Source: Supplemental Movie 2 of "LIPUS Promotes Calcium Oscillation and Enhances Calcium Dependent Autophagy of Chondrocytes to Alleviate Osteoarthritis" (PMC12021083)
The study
The authors apply LIPUS, a gentle mechanical stimulus used in physical therapy, to cartilage cells (chondrocytes) in models of osteoarthritis, and test what it does to calcium signalling, autophagy and cartilage matrix.

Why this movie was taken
It is the LIPUS-treated half of a pair; Movie 1 is taken to be the untreated control. Primary chondrocytes from the knees of newborn mice were cultured in a dish, treated with interleukin-1 beta to mimic inflammation, and loaded with the calcium dye Fluo-4 AM (green, brighter when calcium in the cell rises). Single panel, fluorescence microscope; each green spot is a cell. LIPUS: 1.5 MHz, pulsed at 1 kHz, 30 mW per square cm, 20% duty cycle. The label at lower left gives the stage relative to LIPUS (first frame 'Before LIPUS', last 'After LIPUS'). The clock (min:sec) runs from 00:01 to 04:56. Images were collected every 0.5 s according to the methods, but the movie has about one frame per second of clock time. No scale bar in the frames shown.

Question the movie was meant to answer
Does calcium in these cells change in any way before, during or after LIPUS, and if so in which cells and when?

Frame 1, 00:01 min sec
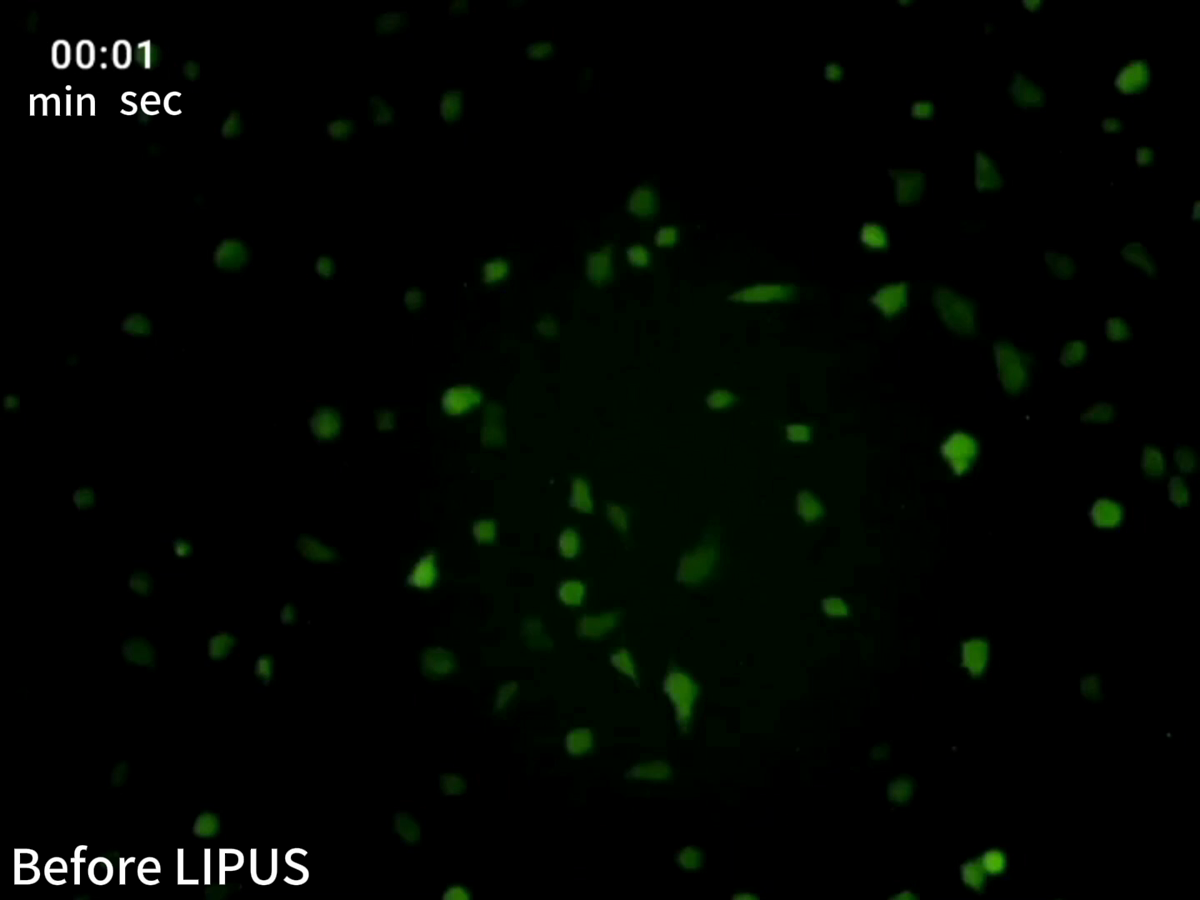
These newborn mouse knee chondrocytes, the cells that build and maintain cartilage matrix, are sitting before ultrasound with unequal Fluo-4 signals, and one frame cannot tell whether any is in mid-transient. In general, a resting chondrocyte holds cytosolic calcium near 100 nM by pumping it out across the plasma membrane and into the endoplasmic reticulum. Mechanical load can raise it through channels such as Piezo1 and TRPV4, with store release through IP3 receptors amplifying the signal. Interleukin-1 beta, used here to mimic osteoarthritic inflammation, is known from other work to drive matrix breakdown and can alter calcium handling. The experiment asks whether LIPUS, a weak mechanical input, changes calcium in these inflamed cells.

The cells lie sparsely, mostly separate, so any signal spreading between them would probably depend more on released messengers such as ATP than on gap junctions. Most are compact or polygonal, while a few are drawn out into spindles, a shape compatible with spreading on the dish or with dedifferentiation. Several compact cells are bright and some broader ones dim. Because Fluo-4 is a single-wavelength dye, this may reflect thickness or dye loading as much as calcium, so each cell's own change over time is the useful measure.

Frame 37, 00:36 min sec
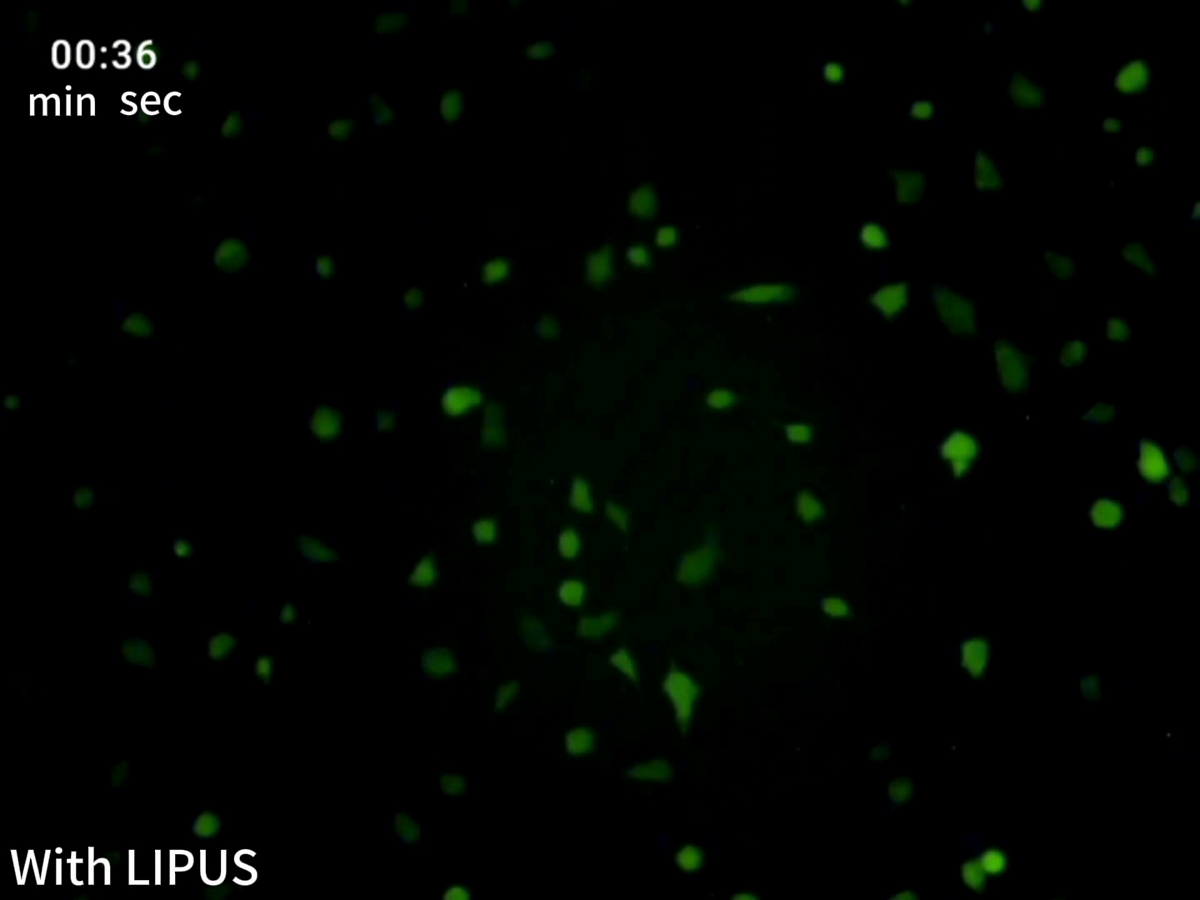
Chondrocytes are already firing before ultrasound, and the largest rise near LIPUS onset begins just ahead of it. LIPUS starts at 00:30. The responder, in the small cluster near the right edge, creeps up from about 00:20, roughly doubles its starting signal by 00:28 and nears its peak by 00:34. Its close neighbours stay dim, so no spread between cells is visible. A slow creep followed by a steep climb would fit entry or small releases that trip store release, though Fluo-4 cannot separate the two.

Because its climb started first, LIPUS cannot have triggered this cell, although it could have shaped the later part. A small round cell near the top also fires before LIPUS, jumping at 00:23, peaking at 00:26 and mostly recovered by 00:36. A bright angular cell left of centre loses nearly half its signal by 00:15, probably as pumps clear an earlier transient.

The first clear rise after onset is in a round cell near the bottom, which starts up at about 00:32 and is still climbing at 00:36. That delay suits a mechanical response, but one cell in such an active dish could also be coincidence.

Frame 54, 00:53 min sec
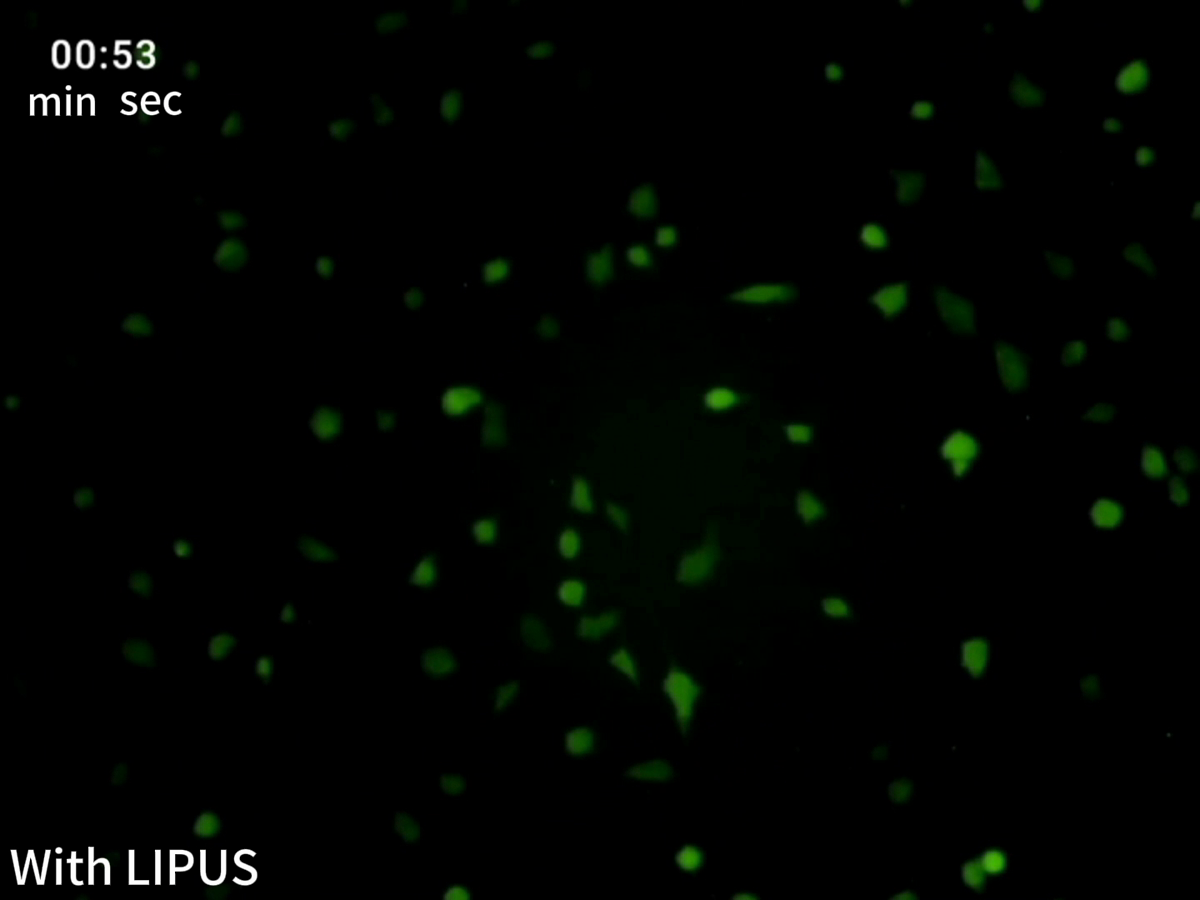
The round chondrocyte near the bottom completes the clearest rise to begin after LIPUS onset, while two other cells far from it start their own. The bottom cell climbs steeply between 00:36 and 00:38, peaks near 00:44 at more than twice its starting signal and is only starting to fall by 00:53. The right-edge responder stays high until about 00:42 and has lost most of its rise by 00:53, so its transient lasts about 20 seconds at half height. That decline suggests entry or store release has waned and SERCA and plasma-membrane pumps are winning. Its neighbours never joined.

Between 00:45 and 00:47 a previously invisible cell appears beside a round cell in the upper left, which fits a sharp calcium rise from a very dim baseline. A compact cell just above the centre climbs more slowly, from about 00:38 to near its peak at 00:53.

Three onsets spread over some 15 seconds in widely separated cells argue against a wave and against one synchronous trigger. They could reflect different thresholds for LIPUS, but firing was already under way before it, so spontaneous activity remains as likely. Many dimmer cells begin a very slight fall.

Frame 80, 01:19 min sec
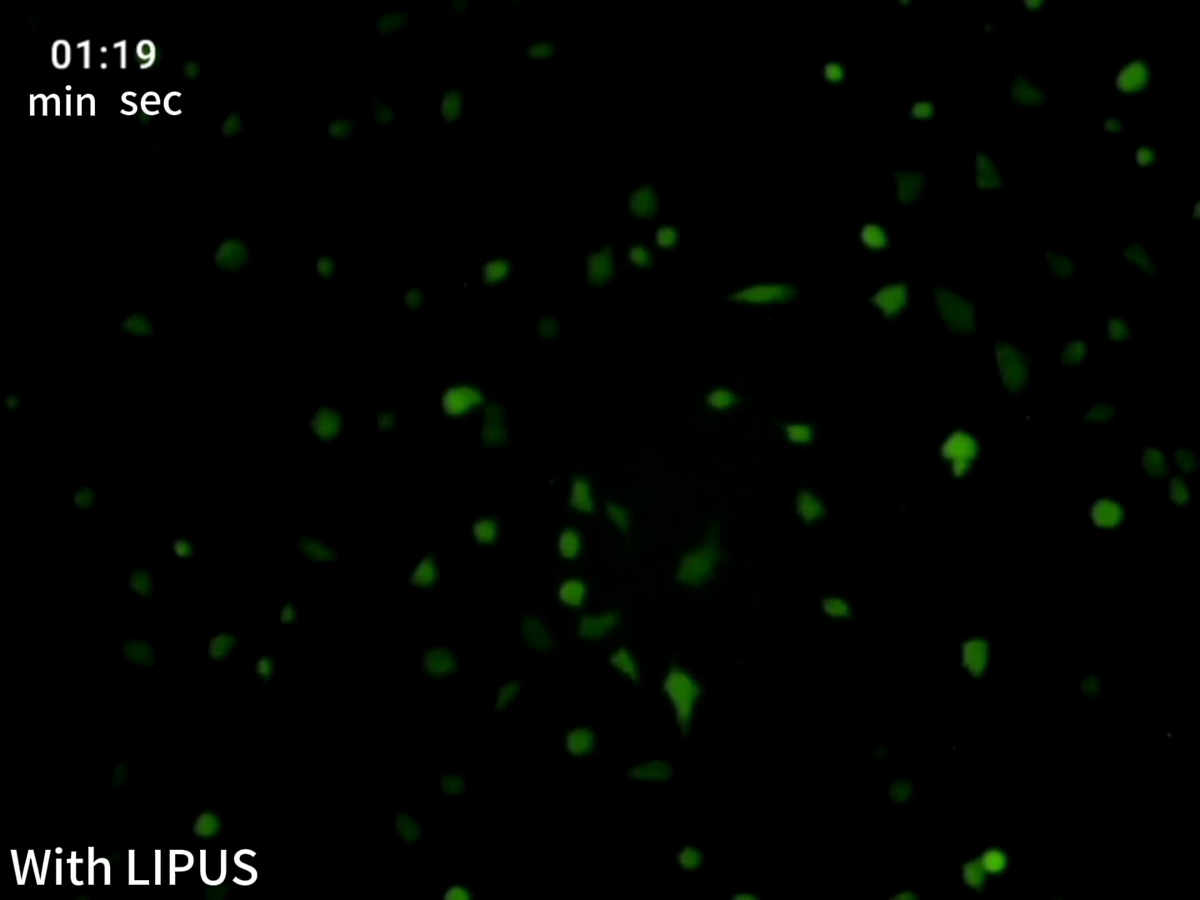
Earlier responders are clearing calcium while LIPUS is still on, and at least two chondrocytes start new rises. The compact cell just above the centre stays high until about 00:58, then returns to its starting level by about 01:14. The cell beside the round one in the upper left fades into the background by 01:00, a transient of about 10 seconds at half height. The right-edge cell and the round one near the bottom also fall, as expected if SERCA and plasma-membrane pumps prevail.

The small round cell near the top fires again at 01:01, about 39 seconds after its first transient, and is falling by 01:19. This repeat would fit IP3-receptor release from refilled stores, and a cell that fired before LIPUS may well be following its own rhythm. A cell at the bottom edge jumps at 01:07 and is half recovered about six seconds later.

Beneath these events, many non-firing cells dim slowly, about a quarter of all cells losing more than a tenth of their signal since 00:53. Falling resting calcium, dye loss or bleaching could each cause this. The haze around the central cells fades too, so part may come from the medium or optics.

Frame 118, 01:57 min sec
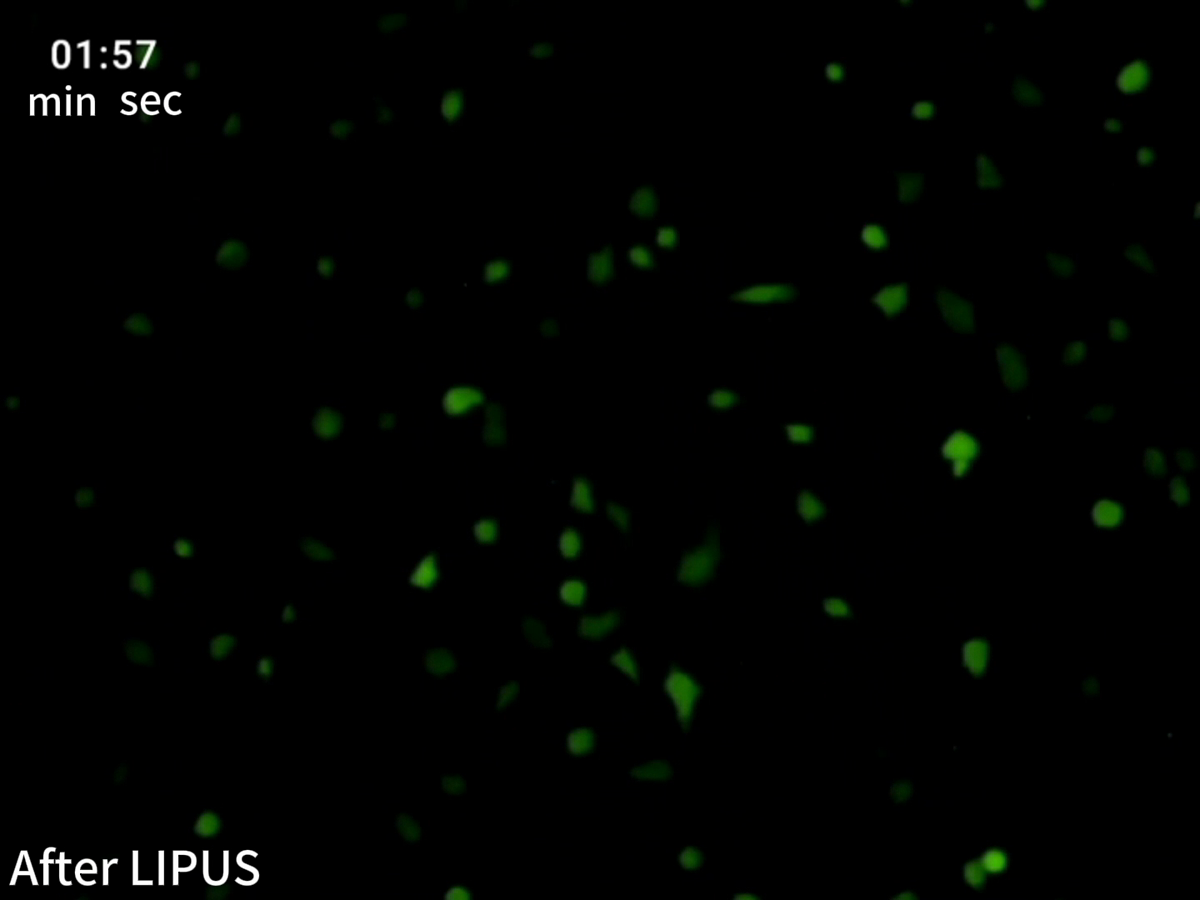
Calcium signalling continues after LIPUS stops at 01:30, and two chondrocytes fire within about three seconds of the switch-off. An oval cell near the top starts up at 01:31 and peaks near 01:41. The angular cell left of centre, low since its early decline, jumps between 01:32 and 01:35, stays high until about 01:51 and has lost a good part of its rise by 01:57. Its neighbours do not follow, again arguing against a spreading wave. The oval cell is also about half recovered by 01:57.

The small round cell near the top fires a third, smaller transient at 01:46, about 45 seconds after its second. A shrinking repeat would fit stores that refill only partly between releases.

The timing of the first two could mean a response to LIPUS ending, or delayed signalling through released ATP or slow IP3 production. Two onsets in a dish that fires every ten seconds or so could also coincide by chance. No population-wide jump follows, but the slow dimming of non-firing cells continues, with more than four in ten of all cells losing over a tenth of their signal since 01:29. It carries on smoothly past the switch-off, so ultrasound is not needed to sustain it.

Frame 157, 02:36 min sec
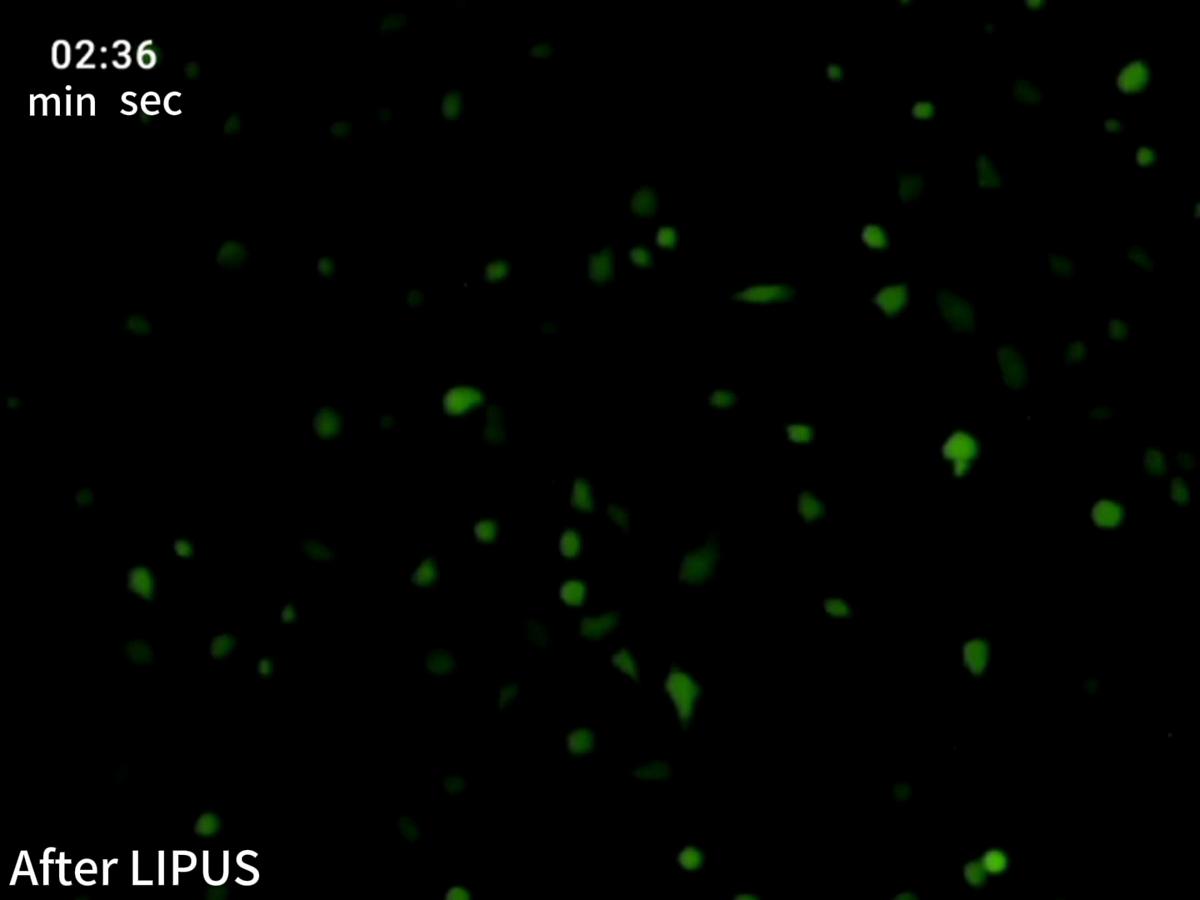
Isolated chondrocytes keep firing about a minute after LIPUS, while the rest of the dish dims. The angular cell left of centre falls by about 02:04 to well under half of its earlier rise, then fires a second, smaller peak at about 02:12 and is near its resting level by 02:30. Two peaks roughly half a minute apart suggest two store releases, with SERCA and plasma-membrane pumps lowering calcium between them.

A compact cell near the left edge behaves differently, creeping up from about 02:00 and still climbing at 02:36. So slow a rise would fit a small imbalance between entry and pumping better than a sudden store release. The smaller cells between these two do not respond, so a relay through them is unlikely. The round cell near the bottom that rose just after LIPUS onset brightens again from about 02:12, more slowly and weakly than before. The oval cell near the top has recovered.

Most non-firing cells keep losing signal, about six in ten of all cells falling by more than a tenth since 01:57. Lower resting calcium, dye loss and bleaching remain possible. The late onsets could be ongoing spontaneous activity or a delayed effect of LIPUS.

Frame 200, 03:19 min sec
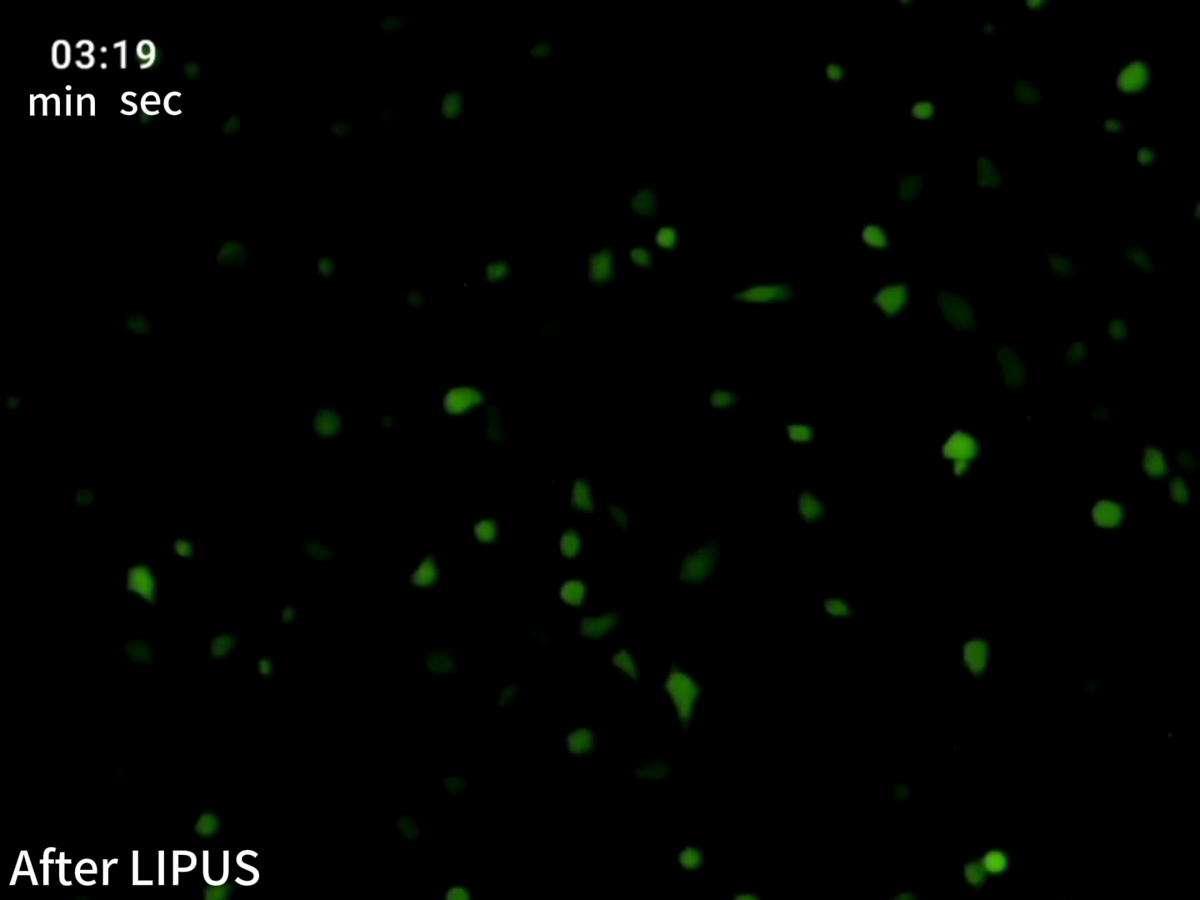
More than a minute after LIPUS, chondrocytes still fire calcium transients singly and out of step. A bean-shaped cell left of centre, already fairly bright at 02:36, jumps within about two seconds near 02:40, is falling by 02:50 and is near its starting level by about 03:05. This fast rise and slower recovery would fit brief store release or channel entry followed by SERCA and plasma-membrane pumping. The dim cell beside it never brightens, so even close neighbours show no sign of passing the signal on.

The compact cell near the left edge keeps climbing until about 02:58 and then holds a high plateau, so entry or repeated release must be keeping pace with the pumps. In the right-edge cluster, the cell that peaked around LIPUS onset rises again between about 02:49 and 03:04. This rise is much slower and smaller than its first, so the same cell can produce quite different responses. The angular cell left of centre creeps up again by 03:19, perhaps beginning another rise.

The general dimming largely stops by about 02:50, with non-firing cells near 60% of their starting signal. Steady bleaching would not be expected to halt like this, but a change in the medium or optics could.

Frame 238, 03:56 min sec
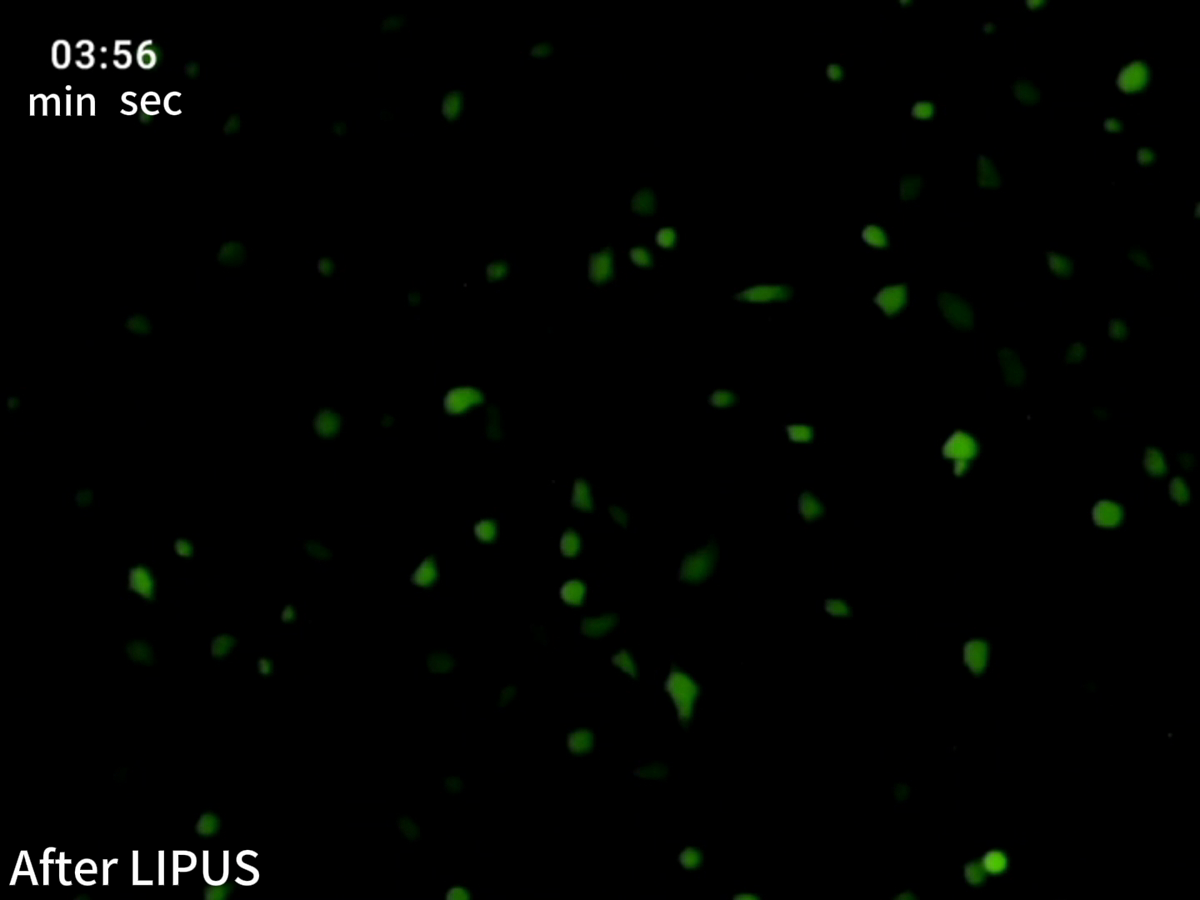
The angular chondrocyte left of centre fires again, completing the rise suspected at 03:19. It is bright by 03:25, stays high until about 03:43, then drops to a modest level by 03:50. Counting the phase under way at the start and the paired peaks around 01:40 and 02:12, this is its fourth high-calcium phase. The gaps between onsets, roughly 35 and then 70 seconds, are too uneven for a strict clock. Irregular store release and SERCA refilling would fit, and activity before LIPUS suggests the cell signals on its own.

The bean-shaped cell produces a small transient at about 03:37, close to a minute after its large one, which would fit a partly refilled store. A previously dim chondrocyte toward the upper right brightens gradually from about 03:25 and is still rising at 03:56. The compact cell near the left edge peaks at about 03:44 and is clearly declining by 03:56, after more than 90 seconds of elevated calcium. Such slow rises beside abrupt ones suggest that cells differ in how entry, release and pumping are balanced.

Signalling is still confined to a few independent cells, with no collective response, although about a third of all cells dim a little further.

